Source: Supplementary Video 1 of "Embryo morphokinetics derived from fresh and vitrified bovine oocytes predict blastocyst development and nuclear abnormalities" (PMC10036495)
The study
The authors fertilise in vitro matured cow oocytes, either fresh or vitrified and warmed, and film the presumptive zygotes during culture. They score the timing and nature of the early divisions and ask how these relate to later development.

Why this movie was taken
It illustrates one of the timing features scored in the time-lapse analysis. A single bovine embryo is seen in one microwell of a Well-of-the-Well dish, filmed by a compact digital inverted microscope (Primo Vision) inside the incubator (5% CO2, 5% O2, 90% N2). The image is greyscale transmitted light, with no fluorescent marker; bovine cytoplasm appears dark, and overlapping cells can make exact counts difficult. There is one panel. In the study, pictures were taken every 5 min for up to 8 days of culture; the part of culture covered here is not stated, and no clock or scale bar is visible in the frames checked. Whether the oocyte was fresh or vitrified is not stated.

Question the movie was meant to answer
When does the embryo divide, how long are the intervals between divisions, and how much do the cells move during each interval?

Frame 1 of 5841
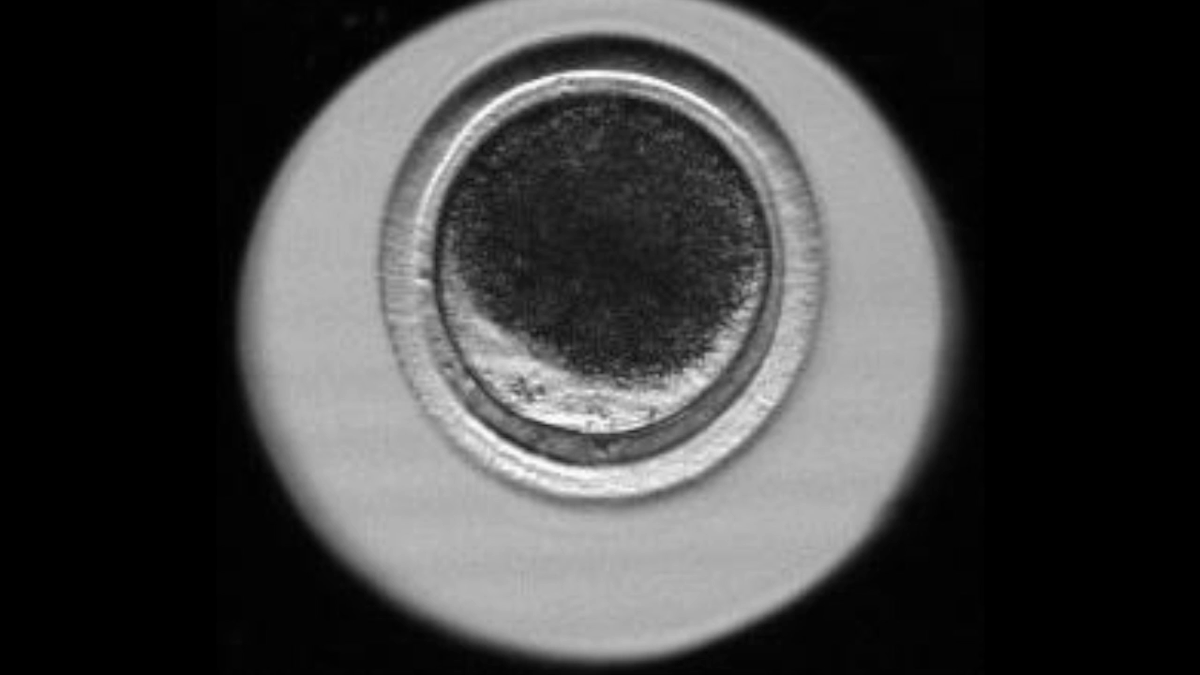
This is a single presumptive zygote, still one undivided cell: the cytoplasm forms one rounded mass with no cleavage furrow. Its dark, granular interior is rich in lipid droplets, which scatter light and, in cattle, usually hide the pronuclei, so fertilisation cannot be confirmed here. The organelles are unevenly distributed. The droplets fill most of the cell, leaving a clear, organelle-poor crescent under the membrane on one side. Such displacement probably reflects cytoskeletal rearrangement before first mitosis, although handling or centrifugal effects could also produce it.

Around the cell, the zona pellucida, a thick glycoprotein coat with faint radial striations, is intact and will hold the blastomeres together. The perivitelline space is widest beside the clear crescent; I cannot identify a polar body in it with confidence.

Normally, sperm-triggered calcium oscillations complete meiosis, the pronuclei form and replicate DNA, and the first mitosis follows roughly a day after insemination. Early cleavages subdivide the egg without growth, run largely on maternal RNA and protein, and precede major genome activation at about the 8- to 16-cell stage in cattle. The experiment asks when those divisions occur, how long the intervals last, and how much the blastomeres move between them.

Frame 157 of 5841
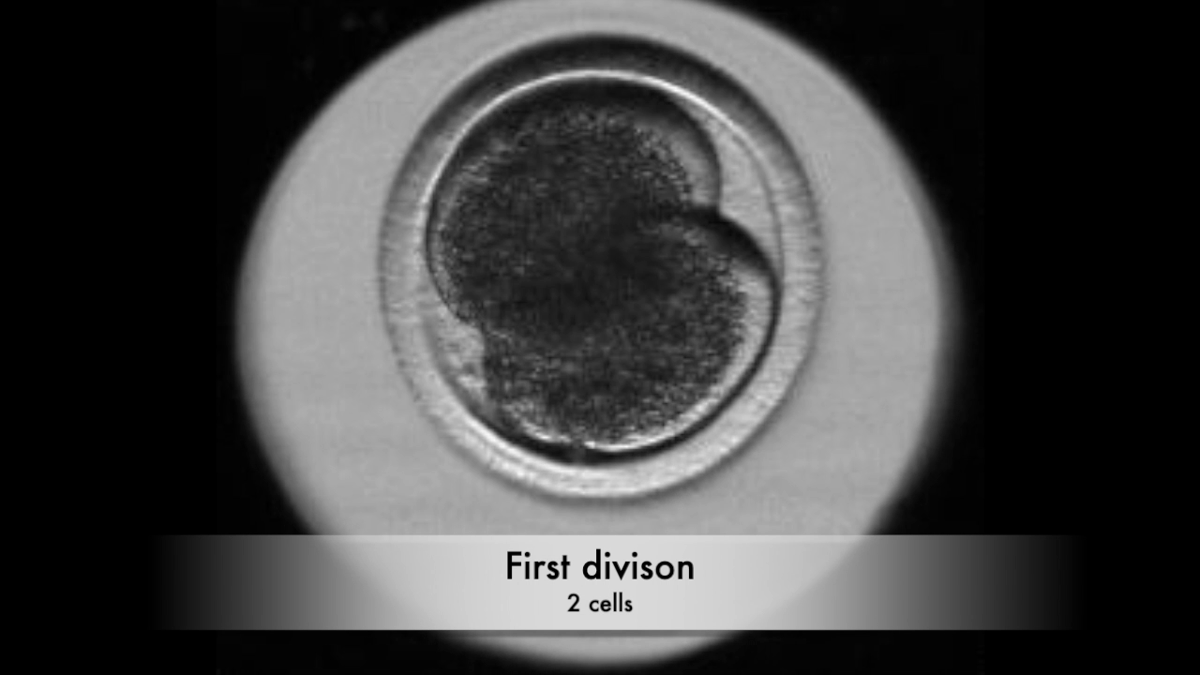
The zygote has completed most or all of its first cleavage, splitting into two blastomeres of roughly similar size. It stayed round for most of the interval while the clear crescent shifted along the cortex and narrowed at its original site, then deep clefts appeared late and quickly at both ends of the cleavage plane. That shift before furrowing favours active cytoplasmic reorganisation over a static handling effect, although the cell rotating inside the zona could contribute.

Probably, anaphase spindle signals activated RhoA at the equator, and an actomyosin ring pulled the membrane inward. Lipid droplets now fill both daughters, leaving organelle-poor rims at parts of their edges. The dark cytoplasm hides the midzone, so I cannot confirm abscission, though the caption scores two cells. Pale granular material in one cleft could be a polar body or a fragment.

The zona keeps its size, as expected for cleavage without growth. The title reports that this embryo becomes a blastocyst after a lag following its third division; that is still to be seen.

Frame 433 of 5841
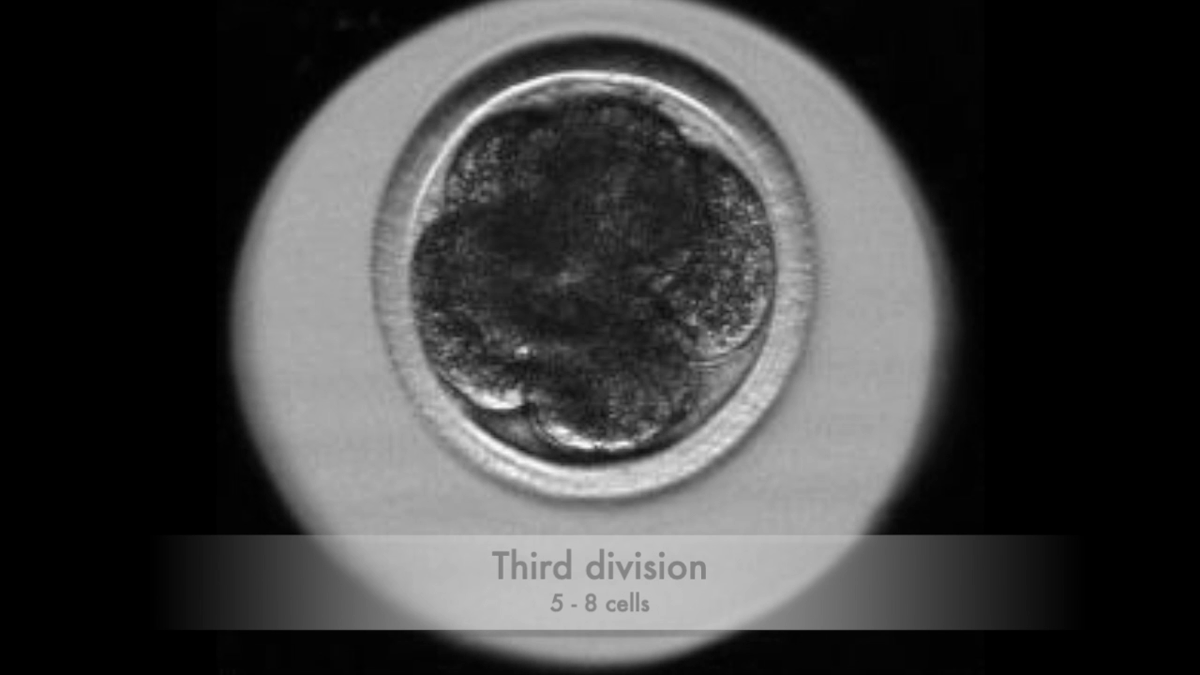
The embryo has passed through its second cleavage and entered or completed its third, partitioning the same cytoplasm into smaller blastomeres inside an unchanged zona. During the two-cell interval the blastomeres moved little. The organelle-poor rim of one thinned as its droplets spread outward, probably through interphase cytoskeletal and organelle redistribution. A continuous border then separated the cells, strengthening the case that the first cytokinesis had finished.

The second cleavage was abrupt and rearranged the cells: one small blastomere lay beside a larger overlapping mass, so unequal division cannot be told from cells hidden in depth. They then shifted only modestly until the next rapid reorganisation, which left at least five rounded lobes. I cannot count further, and the captioned 5–8 range allows for asynchronous division.

The four-cell interval looks shorter in movie frames than the two-cell one, consistent with fast cycles probably still driven by maternal products. Frames do not convert securely to hours.

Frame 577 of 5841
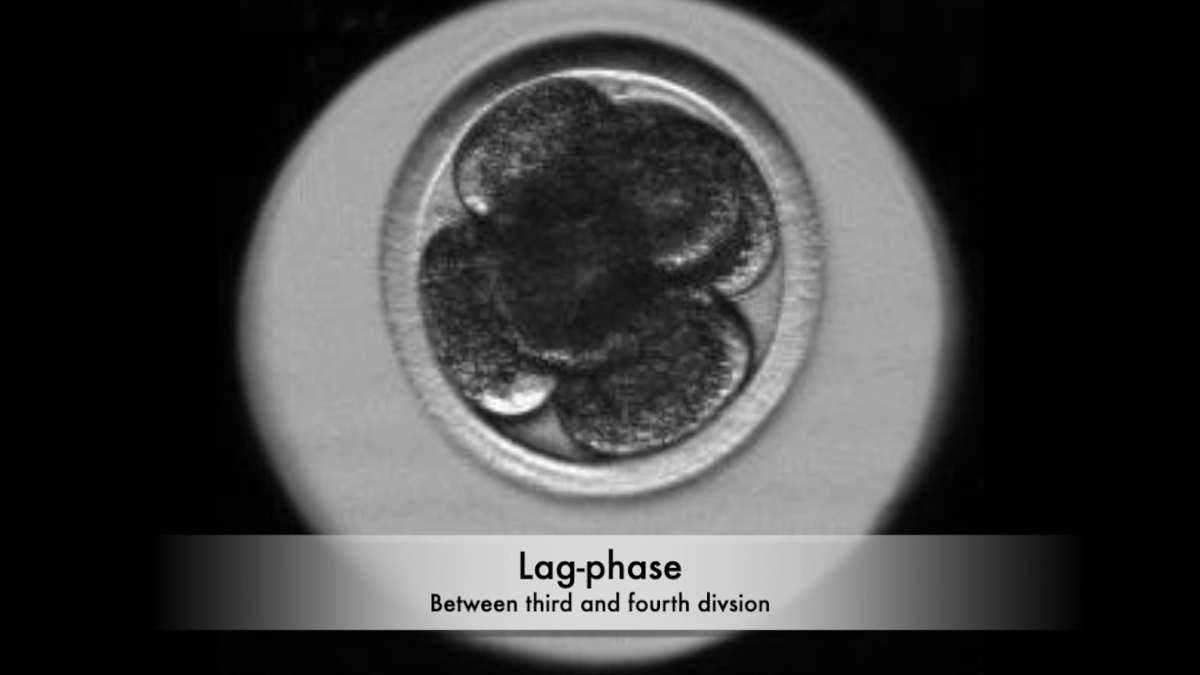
The embryo has finished rearranging after its third cleavage and entered a long interphase, the captioned lag-phase. The blastomeres repositioned quickly at first: one bulged out beside the zona and its neighbours shifted, and possibly some were still completing division. They then held nearly the same places, with no new furrow I can identify. Their borders became more distinct, and at least five cells, probably six, now show. A curved edge in the dark centre suggests one lying over or under the others.

Within this quiet arrangement, droplets lie away from parts of the cortex. One blastomere keeps a broad clear cap, while others gain narrower pale rims, probably through cytoskeletal redistribution of organelles, although refraction at curved edges could exaggerate them.

In cattle, the cycle lengthens around the 8-cell stage as maternal products decline and major genome activation begins. That could explain this pause, but transcription is not visible here. The deep clefts show that the cells have not compacted.

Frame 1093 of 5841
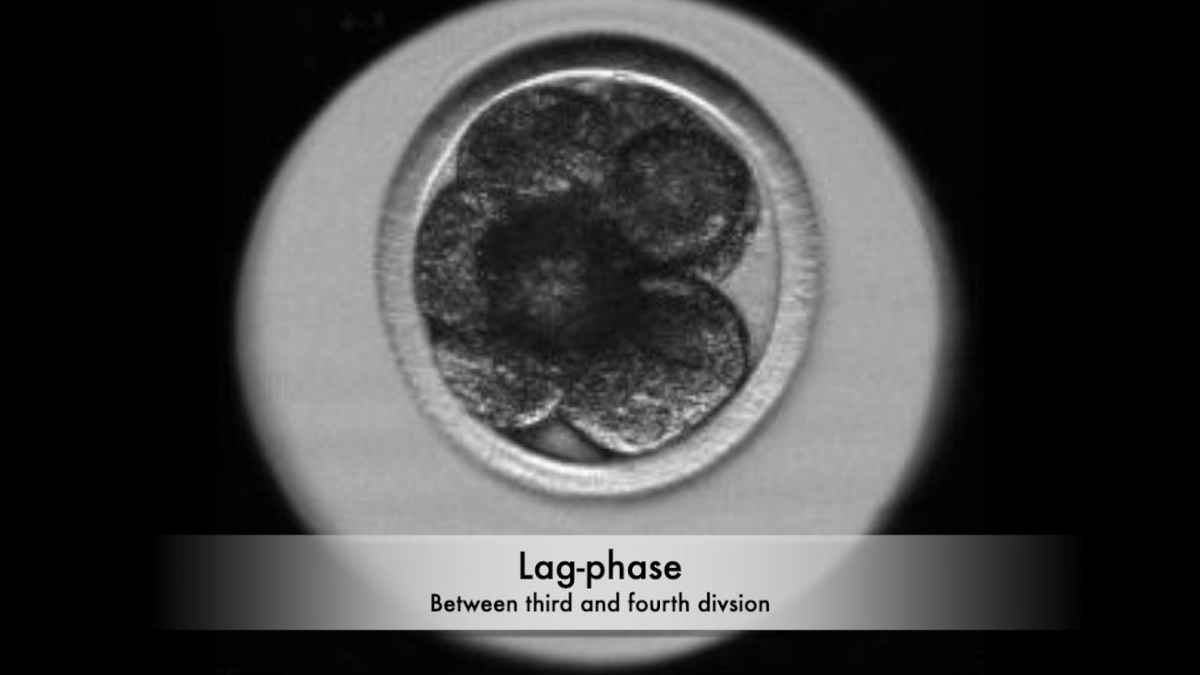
The embryo stayed in a long, quiet interphase for most of this stretch, then reorganised abruptly near its end, probably as the fourth round of cleavage began. Through the quiet period the blastomeres kept their neighbours and no clear furrow appeared. Inside them, the broad clear cap shrank early to a thin rim as droplets spread back toward the cortex, so cytoplasmic reorganisation continued while the cells held still.

The final change is different: the lobe on one flank now shows a border dividing it in two, a smaller rounded cell stands out on the opposite side, and the cells spread into a former gap beside the zona. Asynchronous division fits this best, but hidden blastomeres sliding into view could look similar, and the caption still reads lag-phase. Deep clefts remain elsewhere, arguing against full compaction.

If playback is uniform, this pause exceeds the two- and four-cell intervals, consistent with the cycle lengthening known around bovine genome activation, though transcription remains unseen.

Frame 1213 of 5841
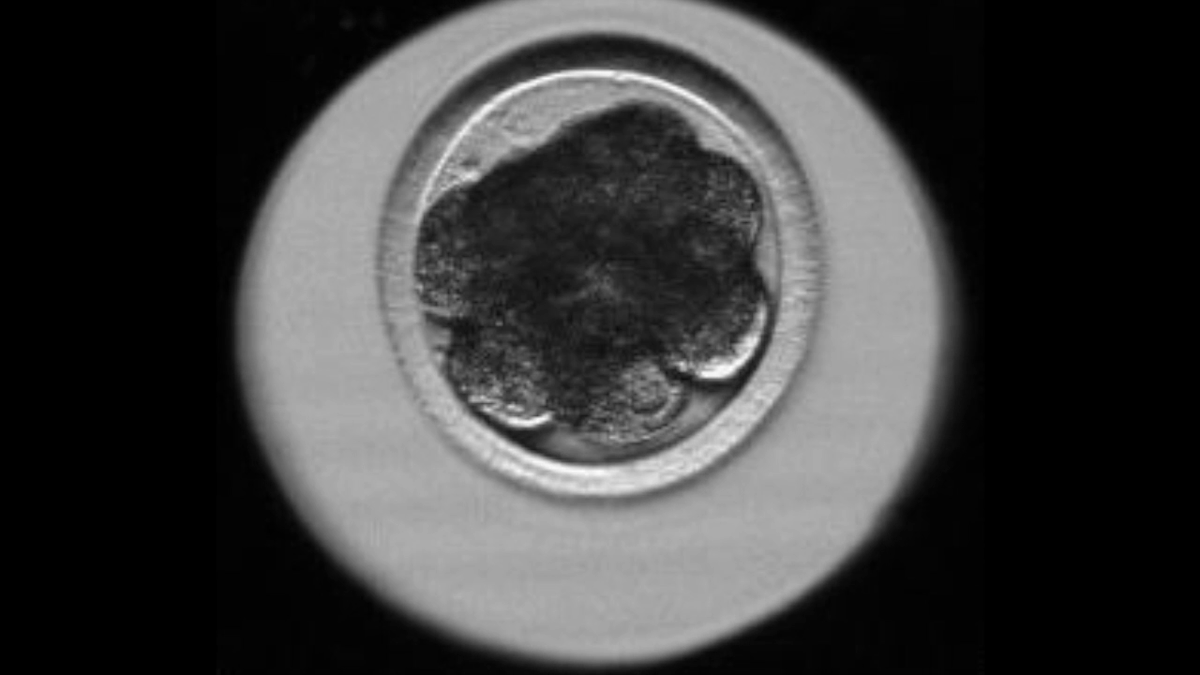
The embryo has carried out its fourth round of cleavage, ending the long pause, and its smaller blastomeres keep rearranging. The large lobes with the deep cleft between them gave way quickly to a ring of smaller lobes, supporting the earlier reading that division was beginning. About seven or eight show at the rim, with more probably hidden in the dark centre; the captioned 9–16 range is plausible, but I cannot confirm it by counting.

The cells then drew away from one side of the zona, exposing a perivitelline space with granular material, possibly fragments or polar-body remnants. Stacking in depth could shrink the outline without losing volume; stronger adhesion is another possibility. Late on, the edge facing that space flattened while clefts reopened opposite, where a small ring-shaped outline appeared in or over one lobe, perhaps a vesicle or fragment. This mixture argues against embryo-wide compaction. Unlike the quiet lag, this stage combines division with continuing movement.

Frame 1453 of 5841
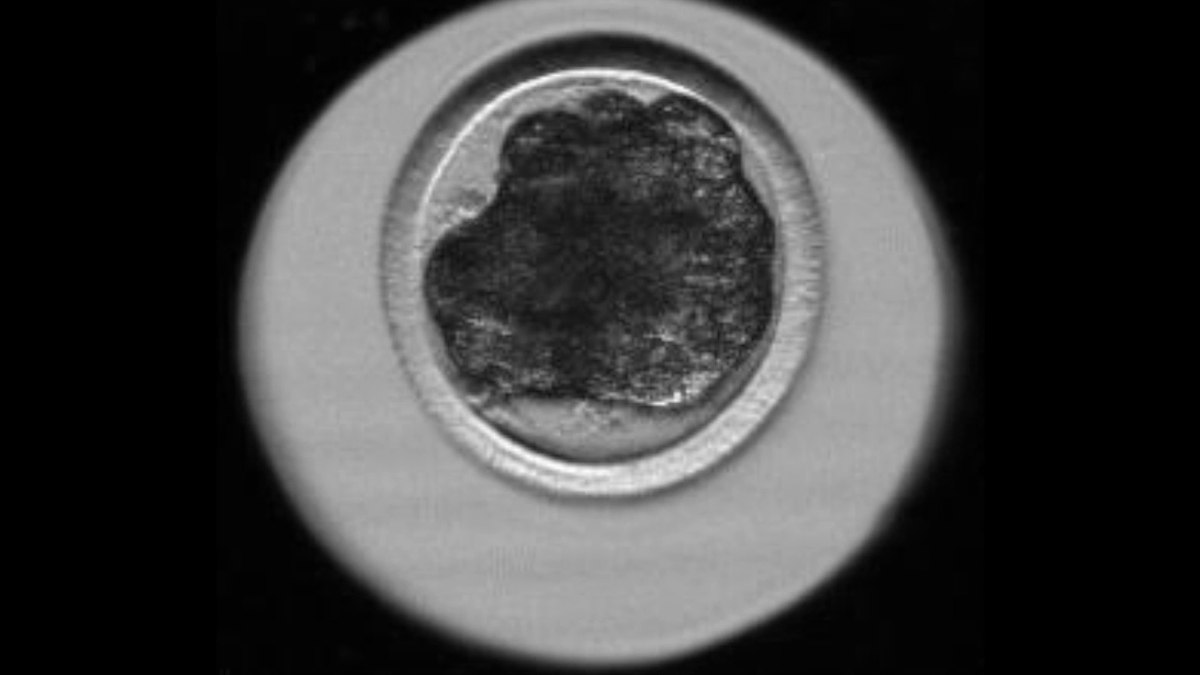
The embryo has probably gone through its fifth cleavage, in two bursts, and some neighbouring cells now fit together more tightly. At first the blastomeres shifted gradually: one lobe pushed toward the zona, the formerly flattened edge indented beside it, and the opposite clefts became shallower. That flattening was therefore temporary. The outline then broke up quickly into smaller lobes, but these drew together again into three broad, smooth-edged lobes. A second burst followed, in which a small rounded cell appeared on one flank and three small lobes came to line the same end. The bursts lie under a hundred frames apart, too close for another full cycle, so asynchronous division within one round fits best, although hidden cells could also have surfaced. The captioned count above 16 is plausible but cannot be checked in the dark mass.

If playback is uniform, this interval was less than half the lag and had more cell movement.

Elsewhere the margin is now smooth, with few visible cell borders. In cattle, E-cadherin adhesion and cortical actomyosin tension begin compaction around 16–32 cells; a local, reversible start is possible, but the remaining lobes show it is incomplete. Granular material outside the mass may be excluded fragments.

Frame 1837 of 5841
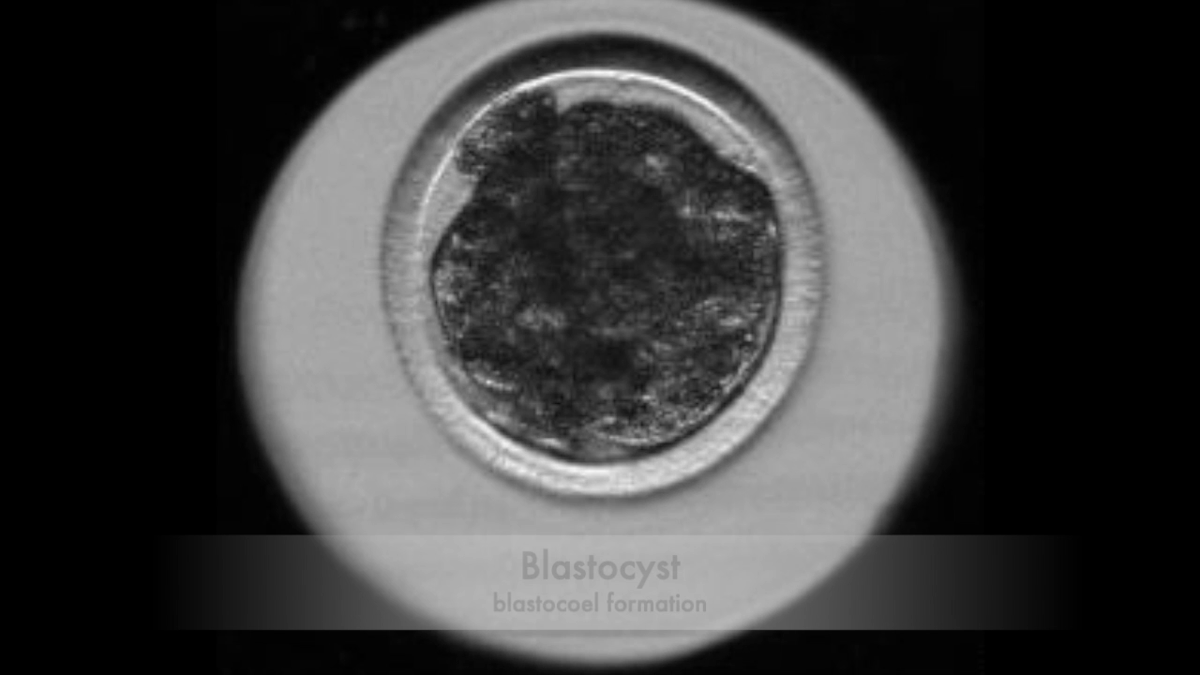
The embryo has compacted into a morula and is now probably beginning to pump fluid inward to form a blastocoel. Compaction was not a single step: the mass drew together, loosened into lobes again, perhaps during another round of division, then tightened into a smooth, rounded body. E-cadherin adhesion and cortical actomyosin tension probably drove this.

Some material stayed outside: an elongated cluster beside the zona and a small rounded cell. The cluster still lies apart, so these may be excluded blastomeres or fragments. The small cell disappeared from view as the mass spread, whether incorporated or covered.

The mass then expanded gradually to occupy most of the perivitelline space, its outer cells forming a thinner, smoother margin, while pale patches appeared within. In mammalian embryos, tight junctions seal the trophectoderm and Na⁺/K⁺-ATPase draws water inward. The patches could be early fluid pockets, but no single cavity is clear, despite the blastocoel caption. The zona has not visibly stretched or thinned, so expansion remains early.

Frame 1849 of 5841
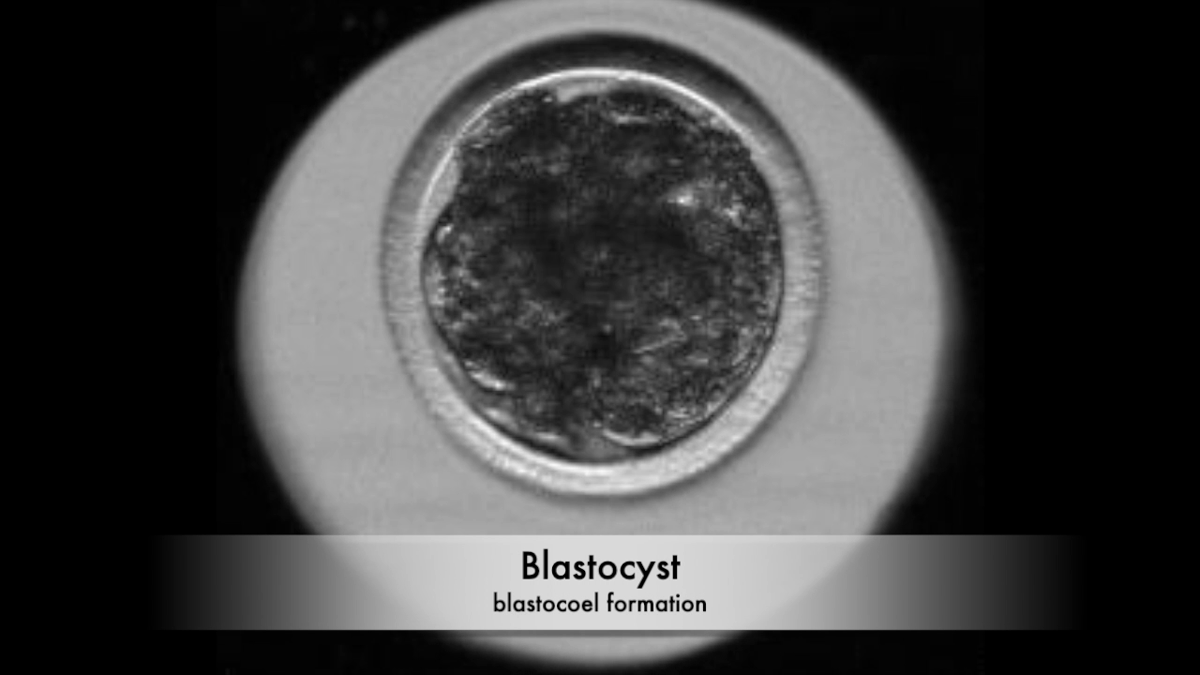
The embryo is still swelling and now fills almost all of the space inside the zona, which fits continued fluid uptake into an early blastocoel. In this short interval the outer cells advanced into most of the gap on the side where the cluster lay, leaving only small slivers of perivitelline space. The swelling is uneven, because the opposite margin was already against the zona and hardly moved. The zona keeps its outer size and shows no clear thinning, so the embryo is filling existing space rather than stretching its coat.

The cluster no longer stands apart: the notch beside it has nearly closed and its border blends into the mass. The expanding embryo may have pressed against or overlapped it, or its cells may have rejoined, so permanent exclusion is now less certain.

Inside, the pale patches and curved borders have rearranged without merging into one cavity. They could be small fluid pockets between cells or shifting cell borders. I cannot yet distinguish an inner cell mass from trophectoderm.

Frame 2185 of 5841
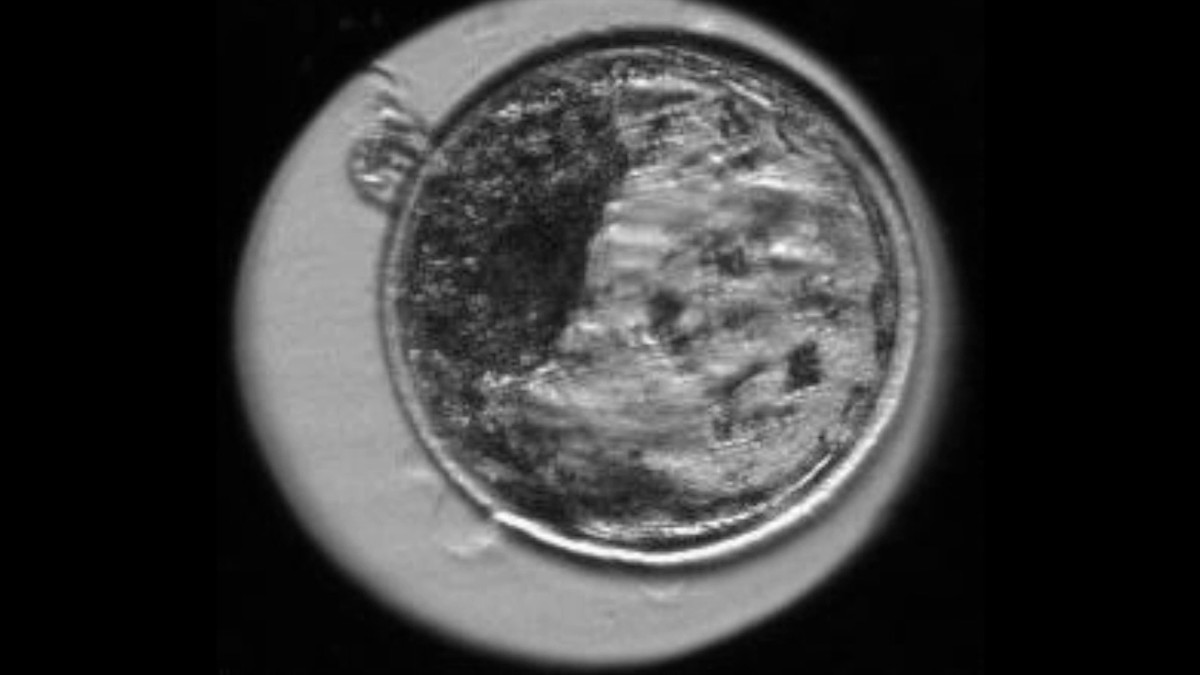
The embryo has become an expanded blastocyst, but it got there in steps, collapsing twice on the way. It closed the last perivitelline gaps, and a pale area appeared off-centre and widened, supporting the earlier reading of the patches as fluid pockets that merged. Within about ten frames it then shrank from the zona, losing roughly 30% of its volume if spherical, and refilled within a few tens of frames. After swelling enough to stretch the zona it did so again, and the zona recoiled and thickened, so the coat had been under elastic tension. Fluid probably escaped through briefly opened trophectoderm junctions, and Na⁺/K⁺-ATPase-driven water entry refilled the cavity, though neither is visible.

The embryo's diameter has ended about 35% greater, some two and a half times the volume, and the zona is about half as thick. A dense mass against one side, increasingly sharply bordered, is most likely the inner cell mass; its apparent shift fits embryo rotation. Thin trophectoderm lines the cavity, and the scattered dark patches are probably lipid-rich parts of its flattened cells.

Small clear blebs appeared outside the zona at several points as it stretched, and later a granular, lobed body grew beside the dense mass. These could be cell material pushing through the zona as hatching begins, or attached debris; I see no clear breach. The formerly separate cluster can no longer be distinguished.

